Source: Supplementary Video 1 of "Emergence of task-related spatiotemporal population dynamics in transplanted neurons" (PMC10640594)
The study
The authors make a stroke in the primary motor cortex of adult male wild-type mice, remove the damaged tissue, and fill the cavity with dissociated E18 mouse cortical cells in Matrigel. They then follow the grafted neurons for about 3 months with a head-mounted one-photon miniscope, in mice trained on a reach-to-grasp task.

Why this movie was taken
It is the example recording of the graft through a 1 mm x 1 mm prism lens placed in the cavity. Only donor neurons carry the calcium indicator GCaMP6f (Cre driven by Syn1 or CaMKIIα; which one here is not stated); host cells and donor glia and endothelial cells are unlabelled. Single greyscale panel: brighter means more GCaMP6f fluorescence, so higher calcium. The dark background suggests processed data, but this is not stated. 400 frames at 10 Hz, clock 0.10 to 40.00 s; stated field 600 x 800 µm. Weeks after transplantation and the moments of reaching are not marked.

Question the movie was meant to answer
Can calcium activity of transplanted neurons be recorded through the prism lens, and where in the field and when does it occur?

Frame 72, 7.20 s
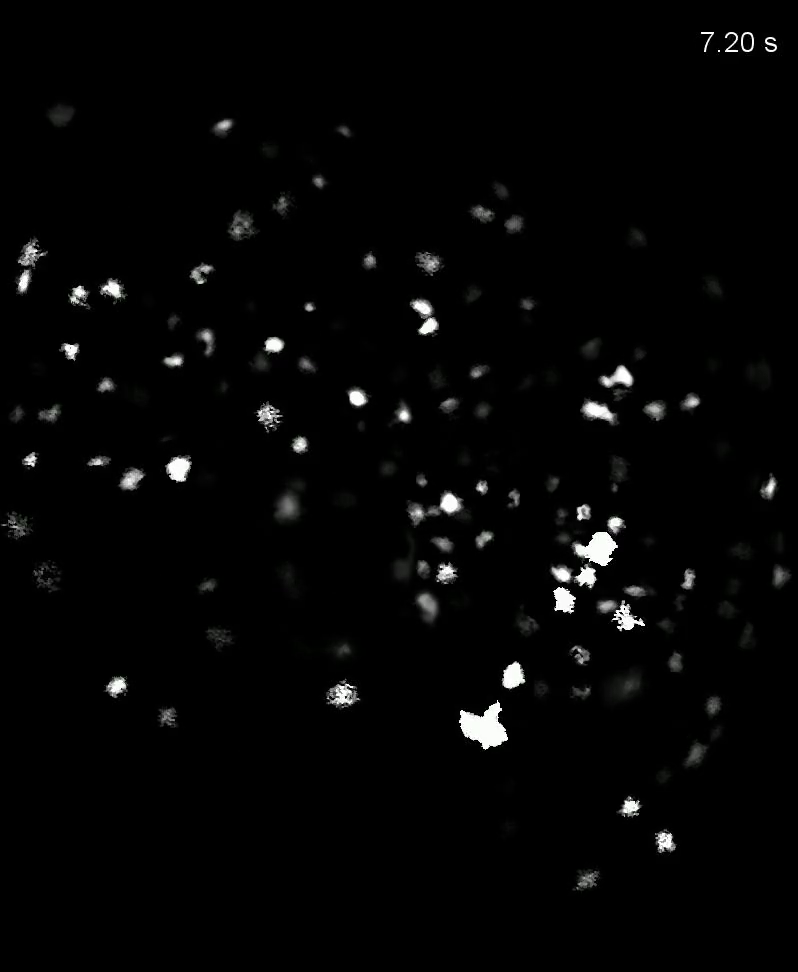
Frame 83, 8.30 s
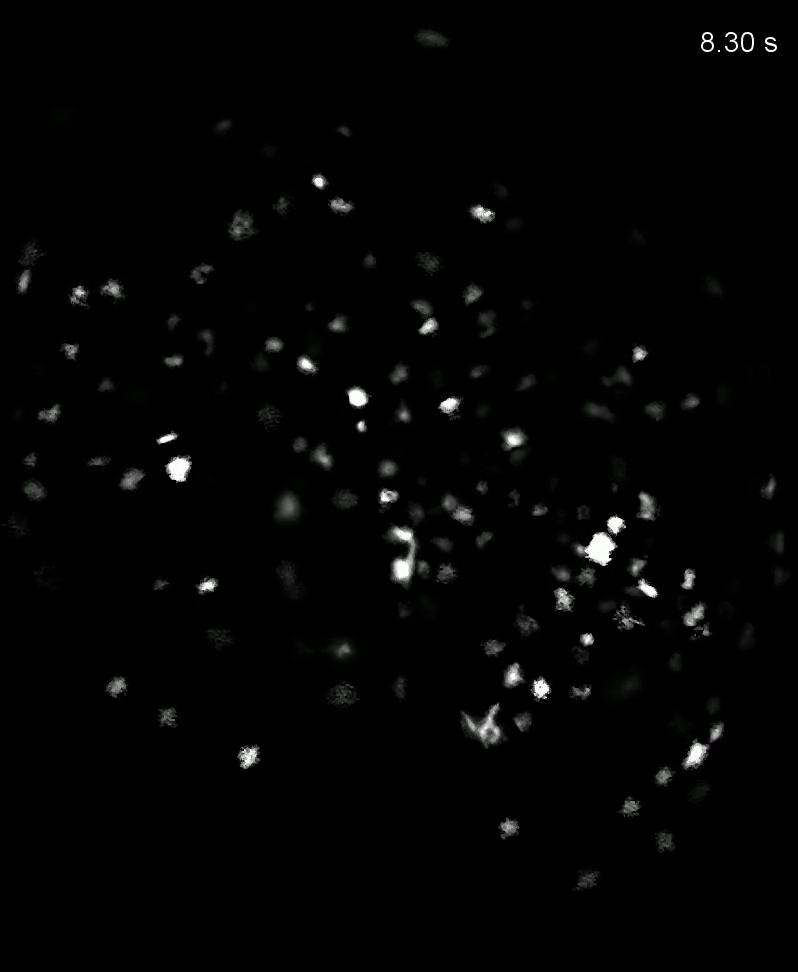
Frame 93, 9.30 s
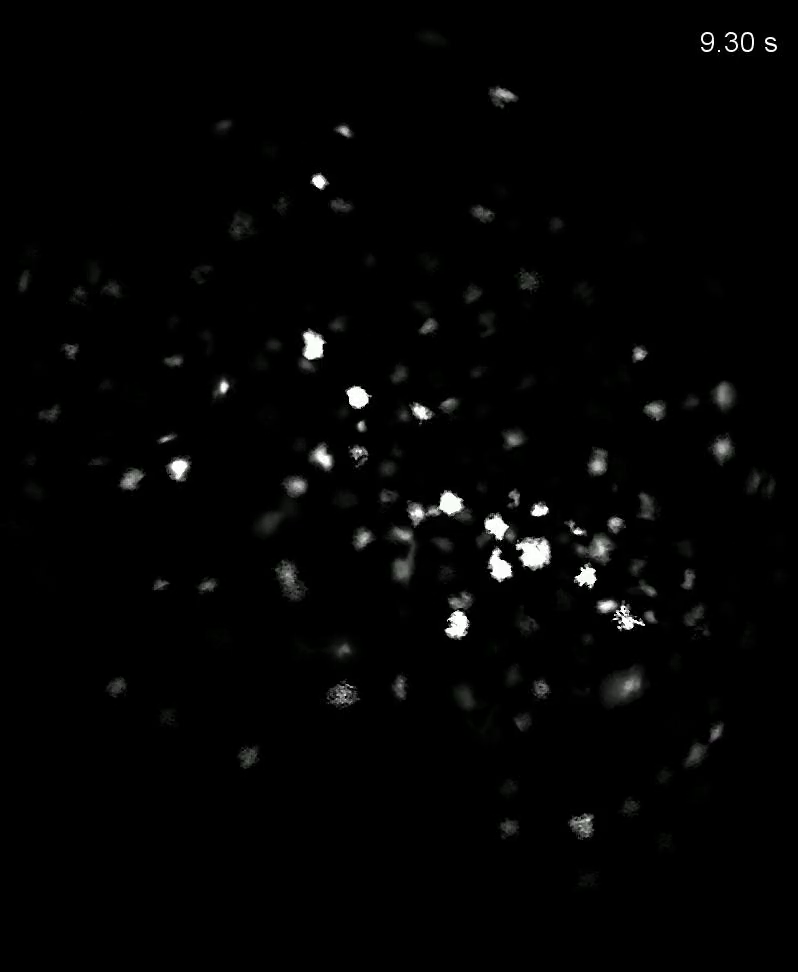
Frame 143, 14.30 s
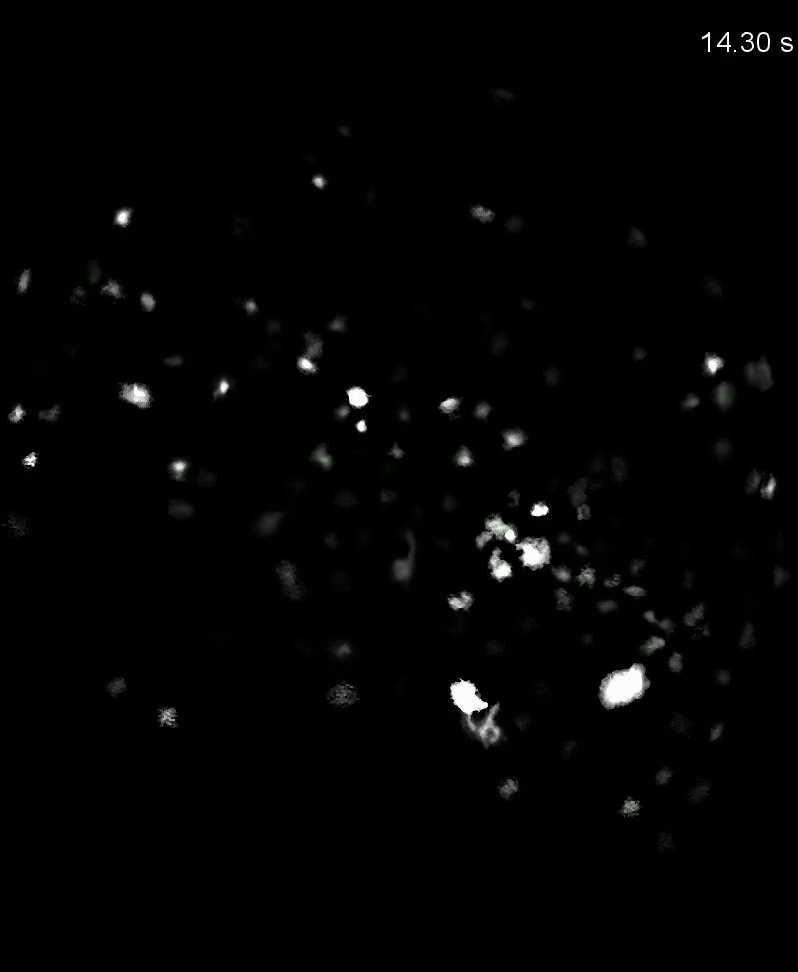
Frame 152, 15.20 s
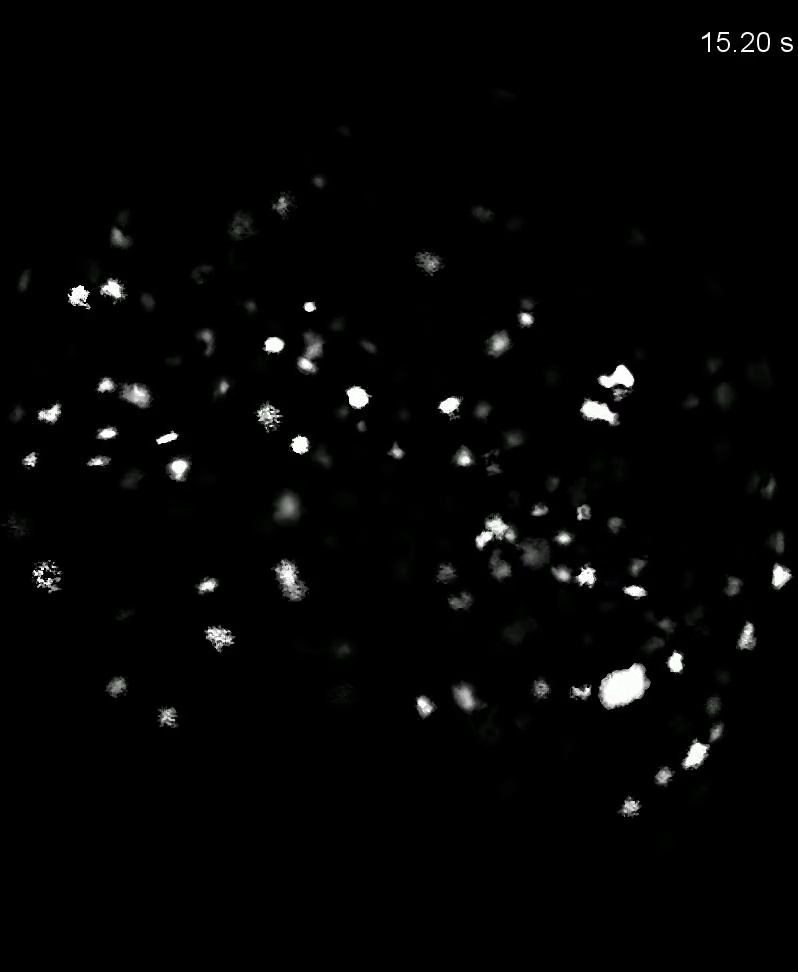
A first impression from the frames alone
One grafted neuron switches into a roughly 28 s high-calcium plateau, then winds down within the recording. Seen: this cell is absent at 0.1 to 5.8 s, saturated by 6.9 s, and bright or saturated in essentially every sampled frame until about 35 s. It weakens from about 34 to 36 s, is dim at 38.8 s, and stays dim at 39.8 and 40.0 s while many other cells surge. It stays bright through the lull near 27.4 to 28 s and shows no obvious link to the broad recruitments. Almost every other profile fades within about a second or a few seconds. Established: persistent firing can come from intrinsic plateau currents or recurrent excitation, and tonic firing is common in some interneurons. Sustained high calcium can also mark an overloaded or unhealthy cell. Inference: one bounded on-and-off episode fits a switch into tonic firing better than constant high expression. The earlier notes recorded the persistence but not the bounded episode or its end.

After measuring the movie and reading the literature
Grafted neuron's 'plateau' is a long stepped bout
One grafted neuron out of about 240 measured really is active for about 28 seconds, but the flat plateau and slow wind-down come from an over-bright, processed display of a rising and falling series of at least about 30 calcium steps.

Untestable here: the raw trace, the rest of the session, reach times and cell type. Cause is therefore inference.

The cell is real and easy to find: one compact profile at row 397, column 357. It is at zero just before 6.7 s, reaches the display ceiling in one frame, stays there until 36.7 s, and is dim at 40 s. Its bright run is the longest of 250 profiles.

The display hides its shape. 208 of 250 profiles reach the ceiling, and this one is clipped most often. On its unclipped rim the plateau becomes a sawtooth with a swelling and shrinking envelope and about 30 detectable steps, at most 3.3 s apart. The apparent wind-down is one last event at 35.0 s followed by a single exponential with a 1.4 s time constant; that event alone keeps the core at ceiling for 1.8 s. The same decay is running at the first frame (12 falling to 0), so the cell had probably been active before the clip.

One-frame rises and clean exponentials are expected of denoised CaImAn traces, which the Methods describe. I infer that the movie is a reconstruction, so onset speed and decay shape say little about biology.

The long bout survives this correction. Rim signal stays above a quarter of its maximum for 245 frames; 0 of 234 other measurable profiles exceed 108. Shorter sawtooth bouts in other cells suggest one extreme of a range.

Several results cut against a simple train of separate bursts. Above half its maximum the run is only 33 frames. In the longest gap the signal falls to about half, where one decay would leave about a tenth, and falls inside the bout are slower than afterwards. Rim compression may explain this; so may continuous firing. The population link is weak: level correlation is not significant, step coincidence gives p = 0.011, uncorrected, and 30% of 146 busy cells do likewise.

I favour a dense, long train of events in this one bright neuron (about 72%), with tonic or plateau firing at about 15%. Barrage-firing interneurons can last this long and some grafted cells are GAD-positive, but this cell is unidentified. I found no mention of the bout in the parts of the paper examined, which analyse 10 s trials. It was not seen in 2 other movies, both too short to test it. The clock may be off twofold.

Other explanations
1. Steady tonic firing or intrinsic calcium plateau with bounded on and off (first reader): about 15%. For: long, single bout, near-zero before it, slow falls inside it and the half-height 3.3 s gap. Against: amplitude is stepped and varies several-fold; the 'off' is decay after a last discrete event. Deconvolution could cut noisy tonic firing into steps, so it is not excluded.

2. Display or normalisation artefact as the whole account: about 5%. For: 208 of 250 profiles reach the ceiling, the target most often (0.77 of frames), and one event holds the core at ceiling for 1.8 s. Against: 245 vs at most 108 frames on unclipped pixels.

3. Two or more cells, or motion, merged in one footprint: about 5%. For: one-photon imaging, very bright profile. Against: one compact unmoving shape. Needs raw data.

4. Unhealthy or calcium-overloaded cell: about 3%. Against: returns close to zero by the same decay at both ends.

5. Interneuron barrage firing, a cell-type version of rival 1: durations fit (neocortical neurogliaform cells in vivo 35.7 ± 10.9 s) but identity is untested.

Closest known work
Nearest: PMC3952511 (opened), barrage firing in cortical interneurons, mean 35.7 s in neocortical neurogliaform cells in vivo after induced spiking. Same: tens of seconds of continued activity that ends by itself. Differs: host cells, patch recording, anaesthetised, driven, identified type. What is left as new is only the setting: one unidentified grafted neuron, undriven as far as is known.

PMC9952056 (opened): dissociated embryonic telencephalic cells in aspiration-lesioned adult cortex, electrodes. Same: close graft model, spontaneous firing. Differs: electrical; no bout of tens of seconds in passages read.

PMC11452489 (opened): depolarisation plateaus behind large calcium signals in cultured neurons, including GCaMP6f; plateaus of hundreds of ms.

PMC6342523 (opened): CaImAn, denoised and reconstructed traces with autoregressive kernels; explains the waveform.

PMC9792589 (opened): human organoid graft; calcium imaging named as future work.

Search results only, not opened: PMC7163081, PMC6194108, PMC3240177.

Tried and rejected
Rank-1 fit with imputed saturated pixels: stuck near 285 units; its 286 'events' discarded. Median ratio from partly saturated pixels: fails in mid-bout (flat 579 values), kept for tails only; its level correlation with the population was -0.26, opposite in sign to the better estimate. Registration of Video 2 to place the reach: failed, so no link to reaching was tested. Odd/even onset test for frame doubling: 1225 even vs 1311 odd, no doubling, but it cannot settle the 20 s vs 40 s conflict. All-cell rim traces dropped the target because its core is clipped; it was measured with its own rim, so pixel selection was not identical between target and comparison cells.

